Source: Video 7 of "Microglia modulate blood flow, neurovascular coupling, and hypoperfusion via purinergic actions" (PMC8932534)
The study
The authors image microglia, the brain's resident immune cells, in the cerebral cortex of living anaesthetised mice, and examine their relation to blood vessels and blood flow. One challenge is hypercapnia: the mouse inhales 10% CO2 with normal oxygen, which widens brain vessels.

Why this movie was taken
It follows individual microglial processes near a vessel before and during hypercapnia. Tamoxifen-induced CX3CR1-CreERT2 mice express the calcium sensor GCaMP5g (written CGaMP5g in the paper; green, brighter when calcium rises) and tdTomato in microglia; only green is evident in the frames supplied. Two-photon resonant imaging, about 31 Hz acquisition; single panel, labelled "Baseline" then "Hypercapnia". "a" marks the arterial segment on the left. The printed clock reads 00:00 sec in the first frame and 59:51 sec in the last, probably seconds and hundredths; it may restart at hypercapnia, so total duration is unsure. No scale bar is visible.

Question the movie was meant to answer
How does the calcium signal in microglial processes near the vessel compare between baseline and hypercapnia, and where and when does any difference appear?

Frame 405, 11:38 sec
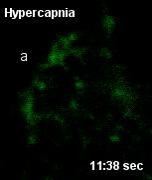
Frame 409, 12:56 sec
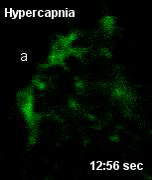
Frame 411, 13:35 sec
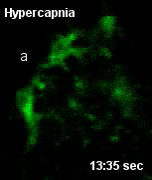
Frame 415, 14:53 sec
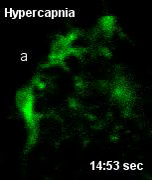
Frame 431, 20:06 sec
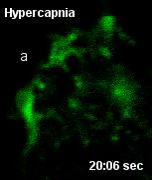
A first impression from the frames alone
The diffuse patch may be the out-of-focus soma, which would make this a periphery-to-soma signal. Seen: the diffuse patch is broad, persists throughout and later lies at the end of a nearly continuous line from the outermost tip (about frames 489-553). In the burst it starts after the upper branch and strand, keeps gaining after the strand has stopped, and is near its fullest at about frame 431. Inference: its size, blur and position fit a cell body just outside the focal plane. If so, perivascular processes fired first and the soma last, as though the cell relayed news from the vessel inward. Blurred overlap of many processes is an alternative.

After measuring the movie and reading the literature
Blurry patch brightens slightly late, not last
In one burst in this film of brain immune cells, a soft blob away from the artery brightens on average about half a second later than the processes beside it, but other parts near the blob brighten earlier or later still, the film appears to be averaged over about 8 seconds, and nothing shows that the blob is the cell body or that a message travels to it.

The claim fails its most direct test. If the soft patch were a cell body answering last, its core should brighten after the processes and the delay should grow toward it. In this single burst the core reaches half-rise at frame 410.5, level with the outer tip (410.2) and lower strand (410.6). A spot 13 µm from the patch is the earliest of 13 structures measured and a twig 17 µm away is the latest. Distance to the patch hardly predicts timing (rho -0.21).

What survives is narrower. The patch is real and persistent, about 8-10 µm across with a brighter core. Averaged over its whole area it lags the upper branch and strand by 0.6-0.8 s, and at matched brightness too. All 13 patch blocks are later than the artery-side median, though only 9 of 13 pass that side's 90th percentile, and neighbouring blocks are not independent. The mid-field spots are not separable from it.

The film's timing also misleads. Frame-to-frame changes are negatively correlated at lags of 22-27 frames in three of three stretches, and in ten of ten regions the fall replays the rise about 24 frames later. The film thus behaves as a running average of near 8 s. The real event lasted about 3-5 s, and the patch's fullness at frame 431 and late decay add no independent support.

Whether the burst is calcium or movement is untested, because no red channel is supplied. A lower-right spot stays flat and few pixels dim, favouring calcium. Against it, spots shift together by about 1 px in the plateau, but in finer time only three of six move and return, and whole-image registration stays within its null range. Published transients in this sensor line average 25 s, with none short.

My reading is a brief, near-synchronous brightening of most structures, starting near the upper branch, with patchy local delays. An inward relay has about 8% support. The soma identity rests on size and blur, helped only by the analogous layout of Fig. 4g.

The source paper shows this burst in Fig. 5c and counts pulses, without onset order or a soma. Inward, outward and non-directional spread are already described in microglia. Only a vessel-first order under hypercapnia would be new, and it is not shown. Unaveraged 31 Hz data with tdTomato and a z-stack are needed.

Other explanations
1) Inward relay, processes then soma (about 8%). For: mean lag of the whole patch. Against: core not later than tip or lower strand, a near spot earliest, tipR latest, weak distance relation; implied 30-45 µm/s over 23-29 µm (my calculation).
2) Brief tissue or focus movement, alone or mixed (about 30%). For: short event with sharp start and end; six spots shifted -0.99 px mean in the plateau, outside all null windows; GCaMP5G transients elsewhere average about 25 s with no short ones. Against: in a finer time course only 3 of 6 spots (mid2, spotA, b2) move and come back; others drift or stay; whole-image registration 0.4 and -0.6 px lies within null; flat spot, little dimming.
3) Patch is overlapping out-of-focus processes or another cell (about 45% for identity). For: blur, uneven timing inside the patch (block half-rise 410.4-413.7). Against: compact body, persistent bright core.
4) Gain change: rejected as sole cause; flat spot against 2-5 fold rises.
5) Saturation: rejected as cause of the lag; 3% of strand and 0% of patch pixels saturated, lag kept at matched amplitude.

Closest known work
Nearest: PMC12772526 (opened): awake mouse microglia; propagating process events go toward the soma, away, or neither, with no significant difference in frequency, and pause at branch points. Same: inward spread is a known event type. Differs: identified somata, 18 cells, no vessel or hypercapnia. What would be left as new is only a vessel-first, soma-later order under hypercapnia, which the present data do not establish.
PMC4424843 (opened): GCaMP5G-tdTomato reporter line; soma-plus-process and process-only transients, about 25 s; multi-cell waves after LPS or bicuculline.
PMC7402678 (opened): processes and soma highly synchronised in waves after status epilepticus.
PMC11089000 (abstract only): process-to-soma calcium in astrocytes.
PMC8932534: source. PMC7770090 could not be opened.

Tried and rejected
Saturation and amplitude as causes of lag; global gain; duplicate frames (none); a second burst (all 25 largest whole-field steps are in frames 404-440); patch sharpening as a focus test (8 px in event versus 8-10, no clear change); whole-image registration (inconclusive); spot-by-spot movement (3 of 6 move and return); local background subtraction (moves the patch core earlier); distance-to-patch ordering (weak). A running median was simulated only for peak height (118 versus 120 for a mean) and cannot be ruled out by that; the linear fall mirror favours a mean. Haze left of the strand rises too, so dim regions may carry stray glow. Video 6 registration failed and is not used.

